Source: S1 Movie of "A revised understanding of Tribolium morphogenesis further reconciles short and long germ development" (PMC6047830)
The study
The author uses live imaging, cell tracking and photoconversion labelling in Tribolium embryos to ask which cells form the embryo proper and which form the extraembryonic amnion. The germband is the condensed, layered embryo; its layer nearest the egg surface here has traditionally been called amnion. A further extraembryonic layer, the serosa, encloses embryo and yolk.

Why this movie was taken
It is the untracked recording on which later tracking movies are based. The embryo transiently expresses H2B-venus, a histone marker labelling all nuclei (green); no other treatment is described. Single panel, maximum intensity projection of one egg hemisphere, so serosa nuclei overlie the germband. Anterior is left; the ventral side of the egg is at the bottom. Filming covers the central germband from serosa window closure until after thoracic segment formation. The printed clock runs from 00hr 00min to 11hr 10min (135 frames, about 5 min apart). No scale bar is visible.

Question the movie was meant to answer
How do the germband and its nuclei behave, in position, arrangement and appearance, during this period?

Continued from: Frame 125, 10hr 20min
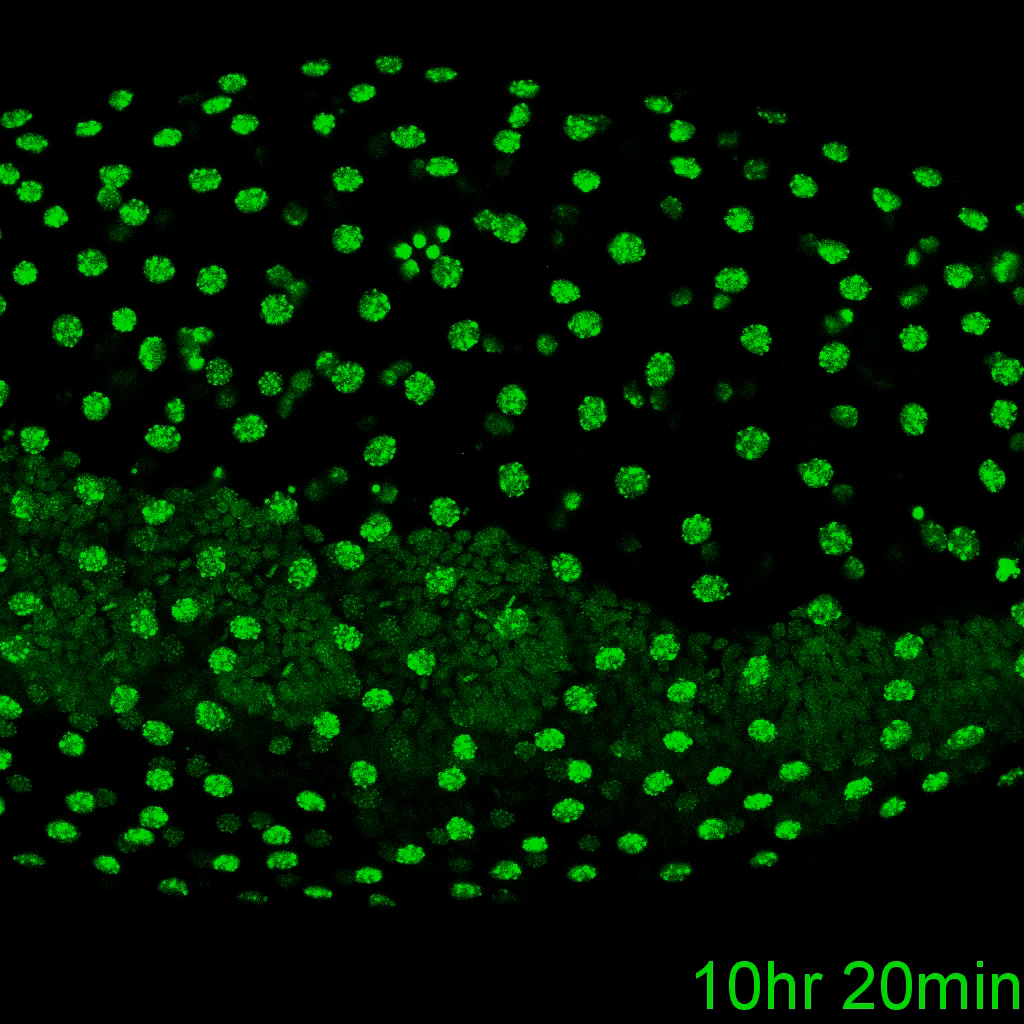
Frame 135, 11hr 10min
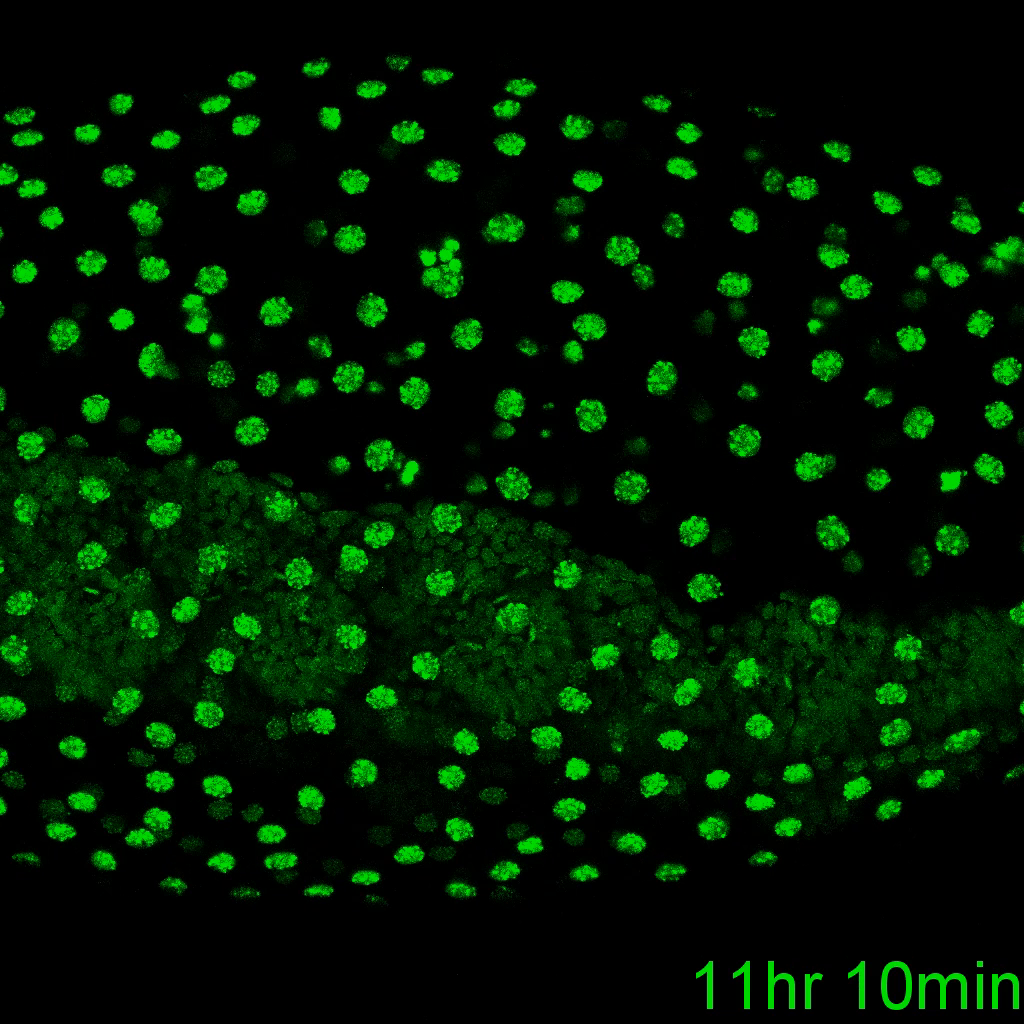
The germband's segmental units become rounder and better separated on their ventral side. Three dense domains now end in curved inner borders with dim gaps between them, and the zone of sparse nuclei reaches farther back beneath the second groove. These domains are probably segment halves bulging beside a deeper midline, perhaps with early limb primordia, though no projecting bud is visible. Dim, widely spaced nuclei in that zone, now including a row along the posterior ventral border, are thin amnion: the surface patch tracked from the start has spread to about 3.6 times its area (S2 Movie, same recording).

The dorsal margin advances mostly after 11hr 00min and fills the front indentation, while the serosa stays nearly still. Because the internal grooves persist, they mark segments better than that marginal notch. Flattened nuclei now lie along parts of this edge, possibly spreading cells or tissue seen side-on.

Scattered metaphase-like bars show continuing division.

Surface cells have moved around the dorsal edge into the embryo proper. In the tracks, none of the roughly 94 flank nuclei followed toward the deeper layer remain at the surface (S2 Movie). A row that began with its outermost nucleus most dorsal now lies in reverse order, that nucleus's position closest to the midline within a dense block (S3 Movie). Much of the layer traditionally called amnion has thus supplied segmented tissue, leaving a thinned remainder ventrally.

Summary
The *Tribolium* germband reshapes and rolls around the egg beneath a serosa that stays almost still. At 00hr 00min it is a broad strip of small, crowded nuclei, and the large, spaced, probably polyploid serosa nuclei overlie and surround it. Over the first 2.5 h it pulses and rolls toward the ventral side, partly together with yolk-associated bodies. Between pulses it returns to a width about a seventh below its starting value. Meanwhile surface nuclei near the midline spread apart and those of the dorsal flank pass around its edge, fastest in the first 2 h. By 03hr 25min the net roll has stopped and the posterior end curves up around the rear of the egg, probably through a mix of elongation and rotation into view. From about 03hr 45min the flank is lobed, and scattered and clustered metaphase-like bars show continuing division. A first dim transverse band appears by 05hr 25min, and from about 07hr 05min two grooves divide the tissue into repeated blocks. After 08hr 50min the flank swings back dorsally, and by 11hr 10min rounded segmental domains lie beside a ventral zone of sparse, dim amnion nuclei.

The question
The movie shows the germband shifting ventrally (00hr 00min to about 02hr 35min), pulsing, segmenting (first band by 05hr 25min, grooves from 07hr 05min) and partly returning dorsally (09hr 00min to 11hr 10min). Its nuclei go from a nearly uniform packed sheet to dense segmental domains under a layer of sparse, round surface nuclei (06hr 25min, 11hr 10min). Untracked, this is only compatible with surface cells entering the embryo, because the projection merges layers and rolling mimics cell movement. The author's tracks of the same recording settle the direction. About 94 tracked flank nuclei leave the surface layer, more than half by 02hr 00min (S2 Movie). A row of nuclei reverses its order around the dorsal edge (S3 Movie). The tracked nuclei that stay at the surface spread to about 3.6 times their original area. How much convergence, intercalation and growth each add to elongation remains unmeasured.

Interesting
1. The embryo and yolk move in repeated back-and-forth pulses (roughly 5–60 min, and again near 02hr 45min and 03hr 35min) while the serosa hardly moves; by 02hr 35min tracked surface nuclei have travelled about 40 times as far as dorsal serosa nuclei. Yolk or germband contraction could drive the pulses, with little adhesion to the serosa. I am confident of the motion, not its source. Imaging yolk actomyosin and inhibiting or locally ablating it would test this.

2. Metaphase-like bars come in short bursts: in the middle and adjoining anterior lobes at 05hr 35–55min, then across the second block and the front of the middle block at 06hr 35–40min. These bursts cross the future groove, so a segment-by-segment clock of division is unlikely. Other work finds a peak of division during thoracic segment formation (PMC7801698) and segment patterning that survives blocked proliferation (PMC5633189). I am moderately confident of the bursts. Counting mitoses with a segment reporter would test the link.

3. Germband tissue ends about 40% dimmer than it began, while serosa nuclei keep their brightness. Division may dilute transient H2B-venus while non-dividing serosa nuclei keep it. However, tracked surface nuclei lose only about a sixth above their local background, so loss of stacked layers and greater depth probably explain part of the drop. Confidence is low to moderate. Depth-corrected intensity along tracked lineages, or a stable histone line, would separate these.

